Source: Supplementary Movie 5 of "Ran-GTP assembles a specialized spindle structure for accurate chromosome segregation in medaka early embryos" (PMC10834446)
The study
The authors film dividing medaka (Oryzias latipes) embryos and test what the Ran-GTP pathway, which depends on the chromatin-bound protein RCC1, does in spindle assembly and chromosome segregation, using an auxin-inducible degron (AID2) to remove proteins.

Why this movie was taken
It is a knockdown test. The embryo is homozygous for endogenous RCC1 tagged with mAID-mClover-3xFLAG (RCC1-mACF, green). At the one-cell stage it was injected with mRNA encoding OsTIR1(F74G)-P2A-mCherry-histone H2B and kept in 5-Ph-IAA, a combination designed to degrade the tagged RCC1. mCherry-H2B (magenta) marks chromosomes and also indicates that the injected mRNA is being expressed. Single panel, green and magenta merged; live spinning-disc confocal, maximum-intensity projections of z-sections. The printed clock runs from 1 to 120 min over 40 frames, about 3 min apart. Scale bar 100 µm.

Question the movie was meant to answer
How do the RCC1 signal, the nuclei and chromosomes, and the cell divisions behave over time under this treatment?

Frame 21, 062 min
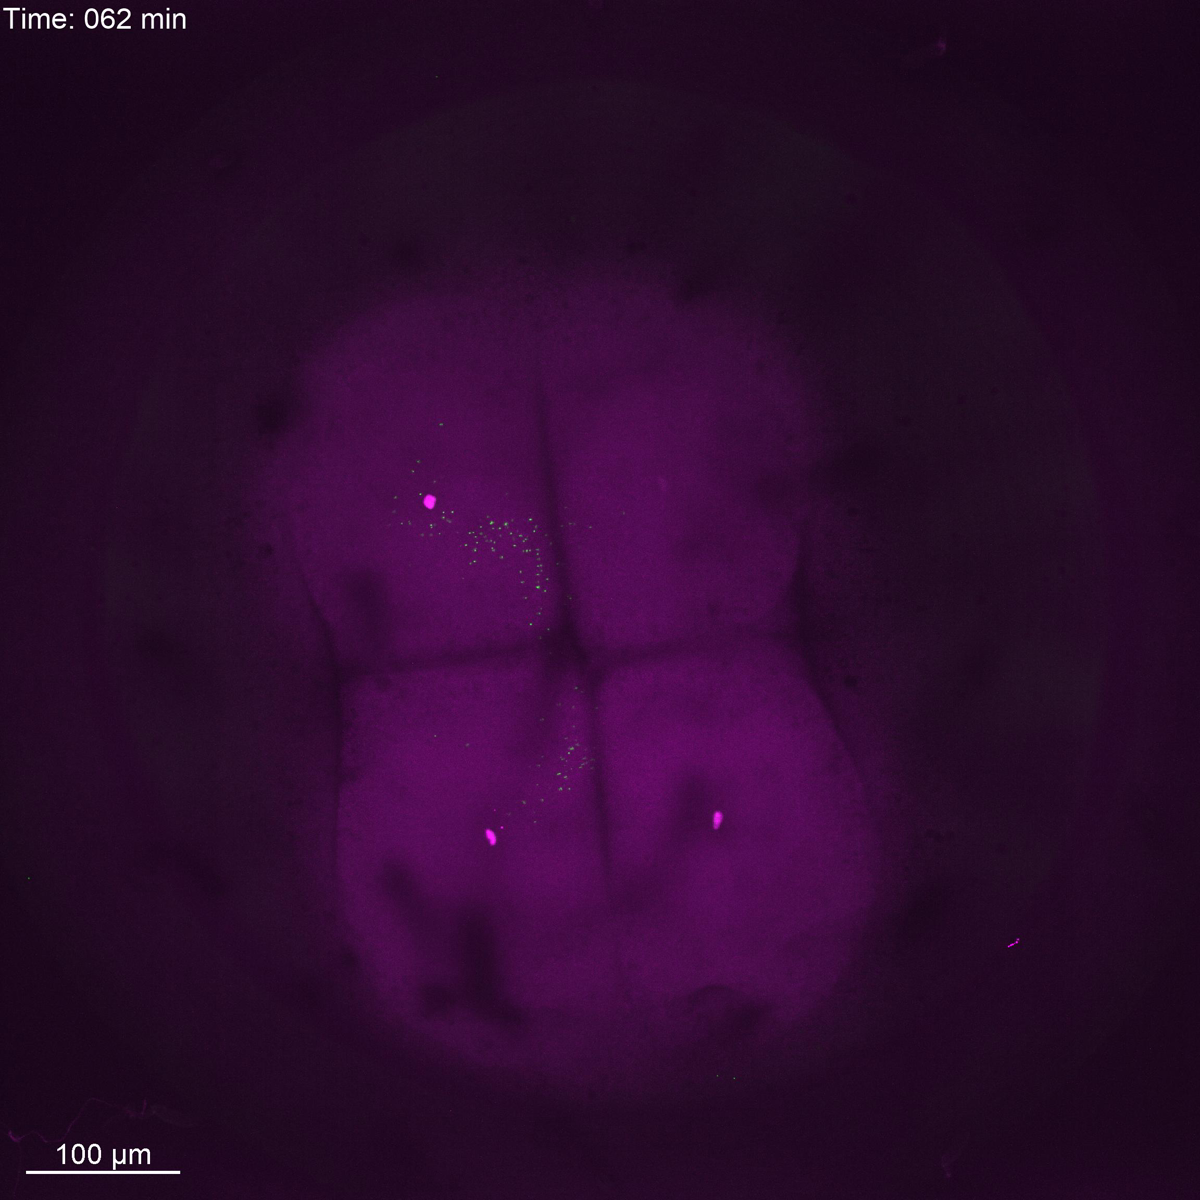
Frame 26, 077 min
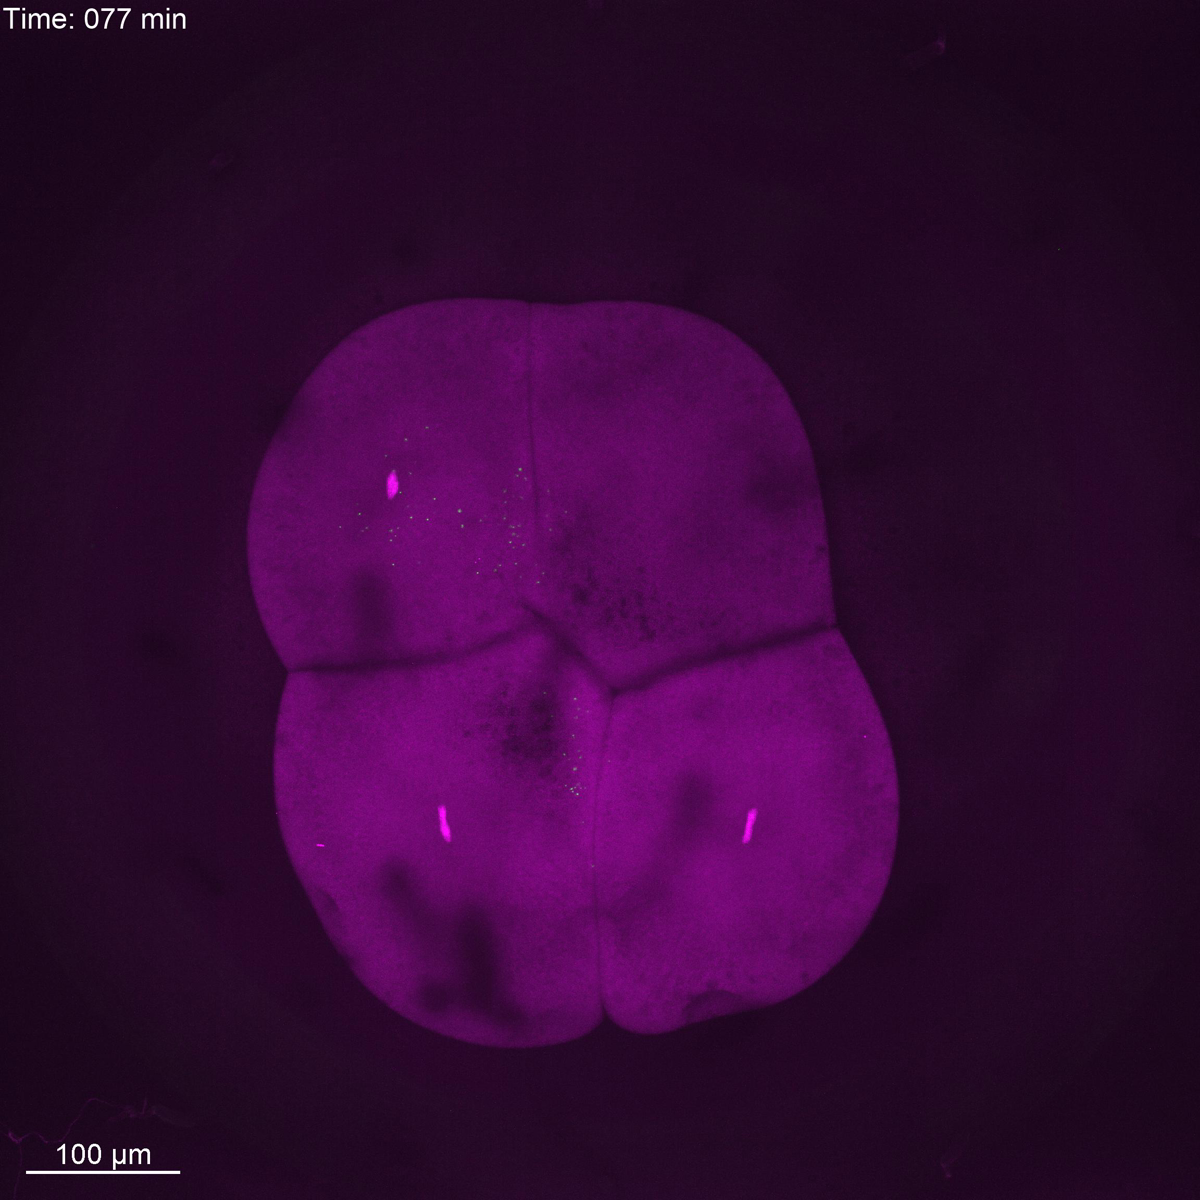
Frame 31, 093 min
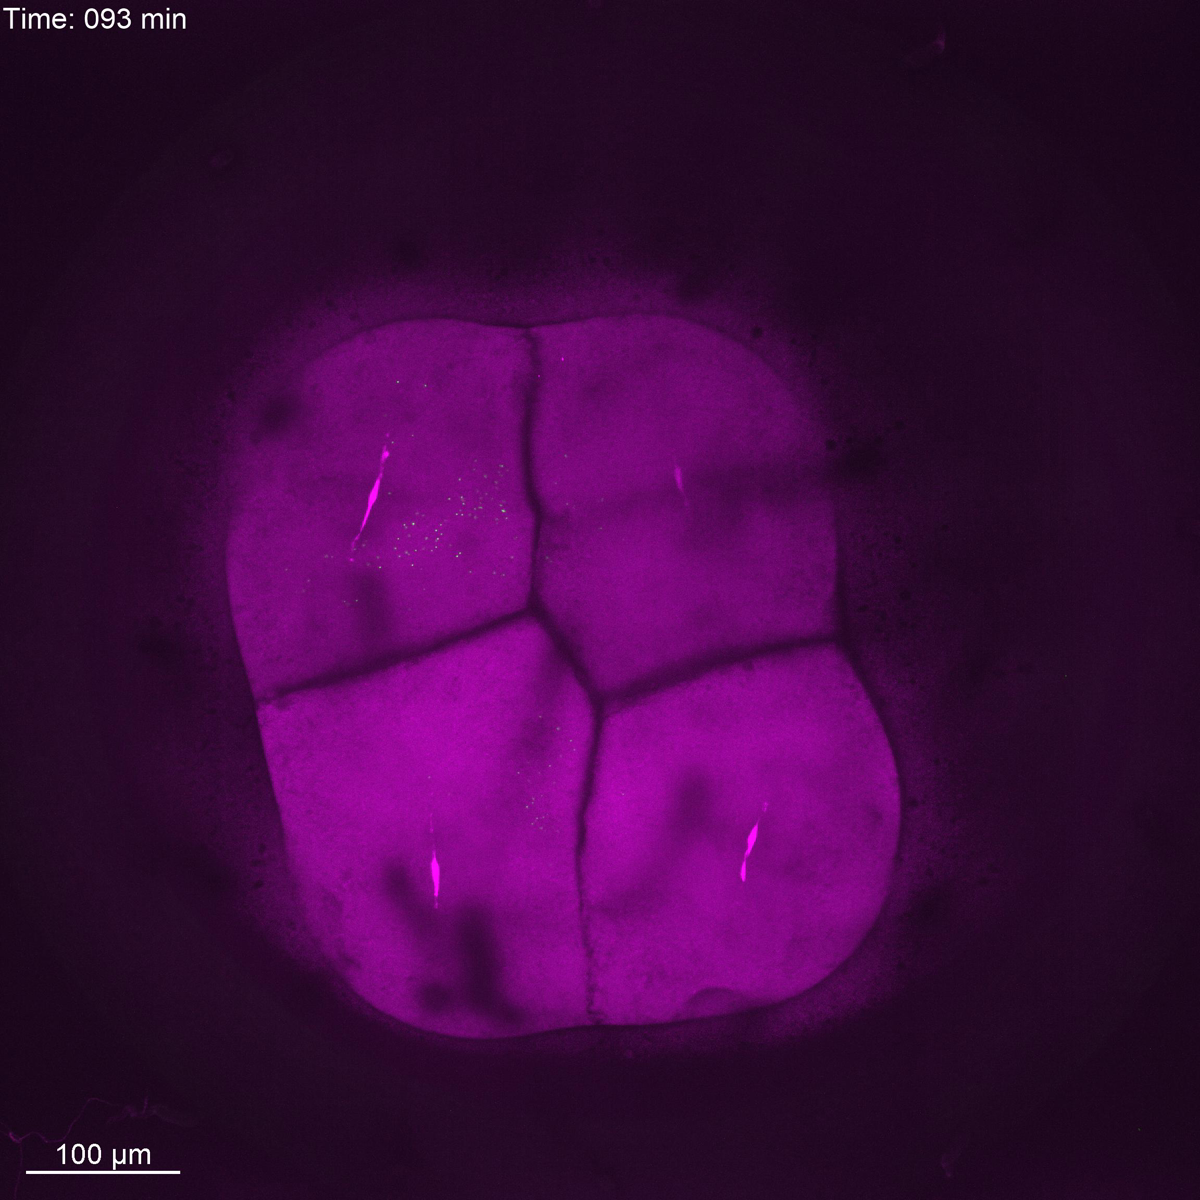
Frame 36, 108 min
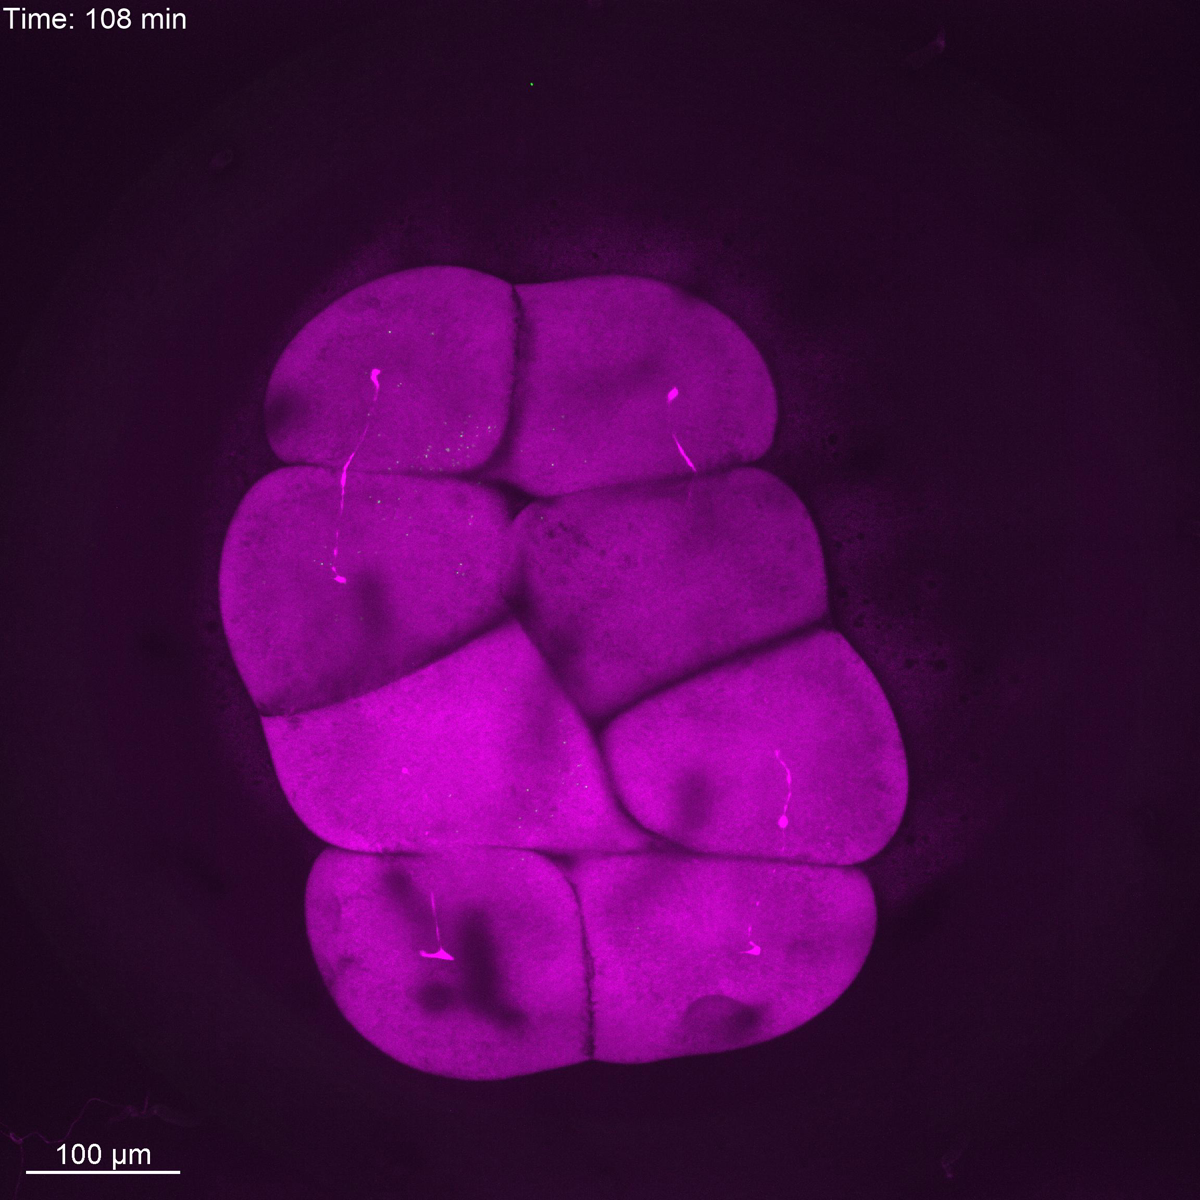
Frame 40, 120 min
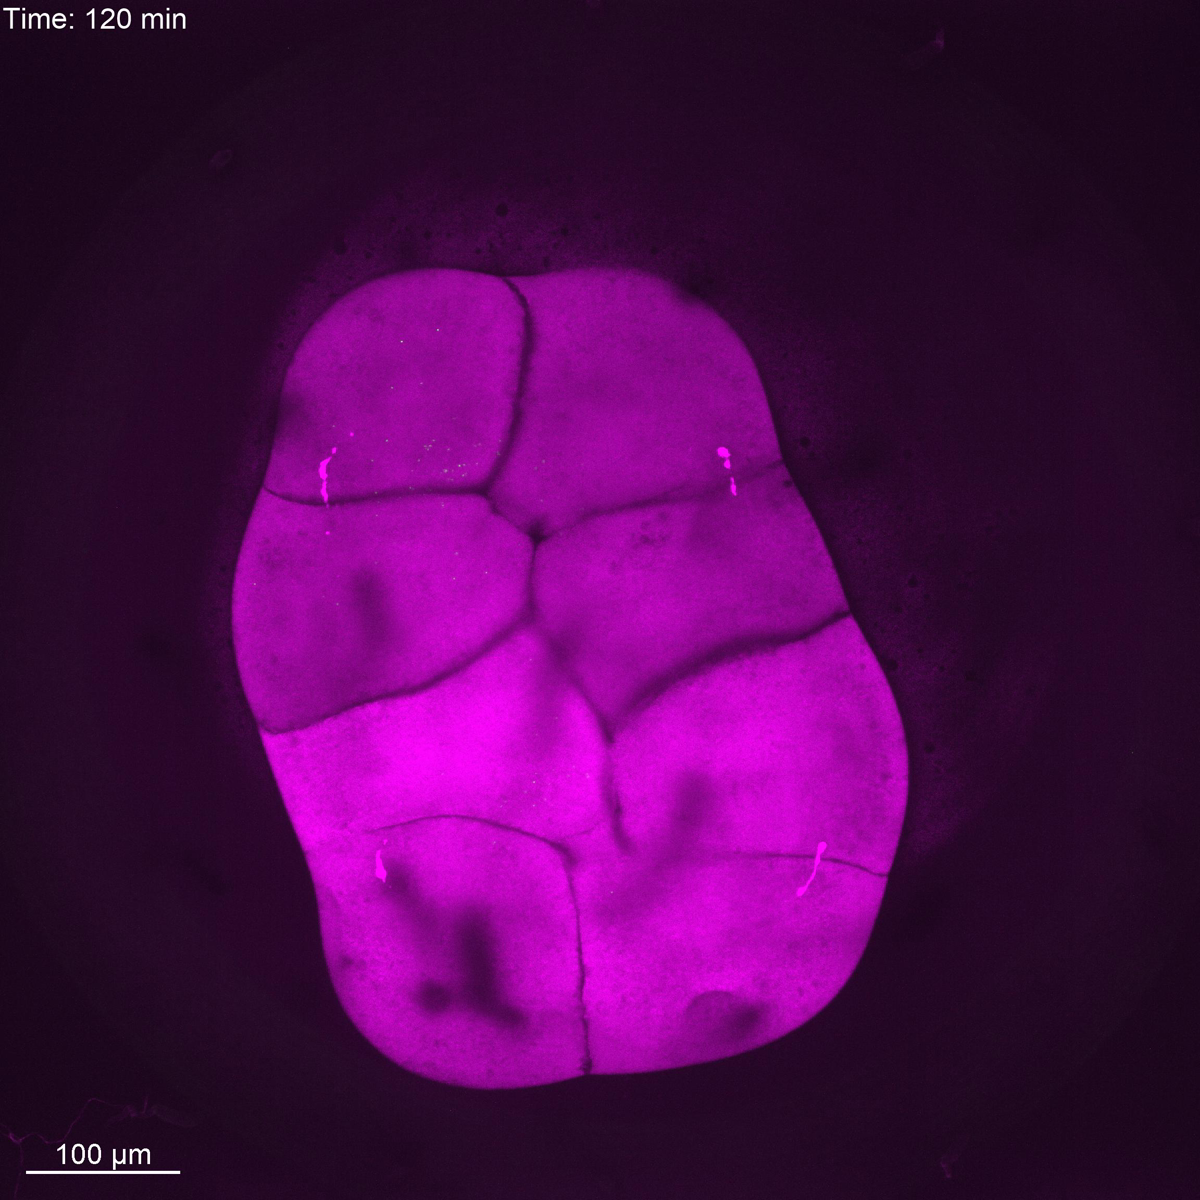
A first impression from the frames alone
Trapped chromatin kinks into outward-pointing chevrons and shifts toward the outer ends of the furrows. Frames: at 111 to 114 min the H2B threads do not simply shorten along their length. In three quadrants they bend where they meet the border, and the apex points away from the embryo midline. By 117 to 120 min the compact bodies lie nearer the outer ends of the borders, and the fourth body also ends near an outer end, although the embryo is not clearly wider. Established: fish furrows deepen and add membrane from the centre outward. Inference: advancing furrow membrane or adhesion may push the chromatin bridge sideways toward the still-open end of the furrow, or cortical flow may carry it. The notes describe retraction to the furrow but not this shared sideways movement.

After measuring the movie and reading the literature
Trapped chromosome bridges shift outward along cleavage furrows
In one medaka embryo lacking RCC1, all four stretched chromosome threads had their crossing of the new cell border move roughly 35 micrometres toward the embryo's outside, two bending into a clear V, and in a second kind of embryo two bent threads had microtubules near the bend, which suggests but does not prove that furrow microtubules carry them.

What cannot be tested comes first: this movie has no microtubule or membrane label, no depth record and no intervention, so the cause of the movement is inferred. It is also one embryo.

The movement itself is real. RCC1 has been degraded, and at the third cleavage chromosomes stretch as threads across four new borders. In 4 of 4 quadrants the crossing point moves outward between 102 and 114 min, by 36-38 µm in three and about 39 µm, less certainly, in the fourth. Left threads go left and right threads go right, while fixed shadows stay within 7.5 px. Along the border, measured in 3 of 4, the fraction rises 0.66 to 0.72, 0.66 to 0.80 and 0.58 to 0.73. The upper-left gain is small and partly reverses. The outward V is clear in 2 of 4, shallow in one and absent in one.

A possible carrier appears in other embryos. In a normal embryo, furrow tubulin occupies the outer half in 4 of 4 third-cleavage furrows within about 12 min of anaphase; in the two measured, its weighted position moves outward overall, although one first falls. In an embryo expressing dominant-negative Ran, one V bridge has its apex 2-4 px from the strongest tubulin focus for four frames. A second V has tubulin near the bend, but up to 27-37 px away in one frame. In the division I counted, just 1 of 7 bridged cells formed a V; six stayed straight, retracted or broke. So an outward-moving array is not enough: a thread probably must survive until the furrow closes on it. Membrane pushing remains a serious rival, and flow is not excluded because two thread ends also moved outward.

The paper says chromosomes are pinched or cleaved by the furrow. Supplementary Fig. 6c pictures one V with apical tubulin, undescribed and possibly from the same embryo as Movie 4. Its knockdown figures with tubulin stop too early. In zebrafish, outward translocation of furrow microtubules and of germ plasm is established (PMC2686166). What remains new is chromatin sharing that outward movement, a new case of a known kind, with carriage at 0.45. To decide, film tubulin, membrane and H2B together in depleted embryos in 3D, and cut the array after the bridge forms.

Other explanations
1. Advancing furrow membrane pushes the thread, microtubules merely sharing the place (about 23%). For: the new border arc ends at the chromatin in 1 of 4 (LL); tubulin is sometimes 27-37 px from the bend. Against: close tubulin and apex in the Movie 4 top cell, which does not exclude pushing.
2. Cortical or cytoplasmic flow (about 10%). Against: UL thread ends moved little (upper 381 to about 365, lower about 335 to 345) while its crossing moved 55 px. For: UR upper end went about 665 to 711 and LR upper end about 778 to 812, also outward, although both threads were shortening. Out-of-focus shadows test sample drift, not flow near the furrow.
3. Shape change of the embryo or border ends (about 4% alone; a contributor). Cells round and flatten during frames 35-38. Against: distance from inner junction rises in 3 of 3 measured; but UL's fraction rises just 0.06.
4. Projection in depth, drift or refocus (about 3%). Against: shadows within 7.5 px and opposite shifts on opposite sides. Depth remains unmeasured.

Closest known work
Nearest: PMC2686166 (opened at passages), zebrafish Aurora B mutant. Same: furrow microtubules translocate along the furrow to its distal ends, germ plasm is compacted there; DNA bridges occur in mutants. Differs: fixed zebrafish; no chromatin carried outward in passages read. What is left as new: trapped chromatin shifting outward in live medaka, and a bent bridge with nearby furrow tubulin.
PMC3630083 (opened at passages): germ plasm at microtubule tips and distal furrow. Differs: cargo is not chromatin.
PMC12916326 (opened at passages): zebrafish contractile band grows centre to yolk boundary with no closed ring. Differs: no chromatin in passages read.
PMC5820297 (opened at passages): C. elegans bridges trapped at the cleavage plane, midbody nuclease. Differs: no sideways movement in passages read.
PMC10834446 (source, opened): pictures one V, does not describe it.

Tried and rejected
Automatic thread mask: unreliable from about frame 35, replaced by eye. Universal V: rejected, 2 of 4 clear in Movie 5 and 1 of 7 in Movie 4's counted division. Tight tubulin-apex coupling in both Movie 4 cells: rejected; the bottom cell has 27-37 px separation in frame 57. Clean exclusion of flow because thread ends stay behind: rejected, two upper ends also moved outward. Drift: not supported. Bleed-through into green: unlikely, most bright chromatin lacks green. RCC1-knockdown tubulin in the paper: Fig. 8 and Supplementary Fig. 8 stop before this stage. Movies 2 and 3 not opened. Searches found no such transport but cover titles and abstracts of open papers only.

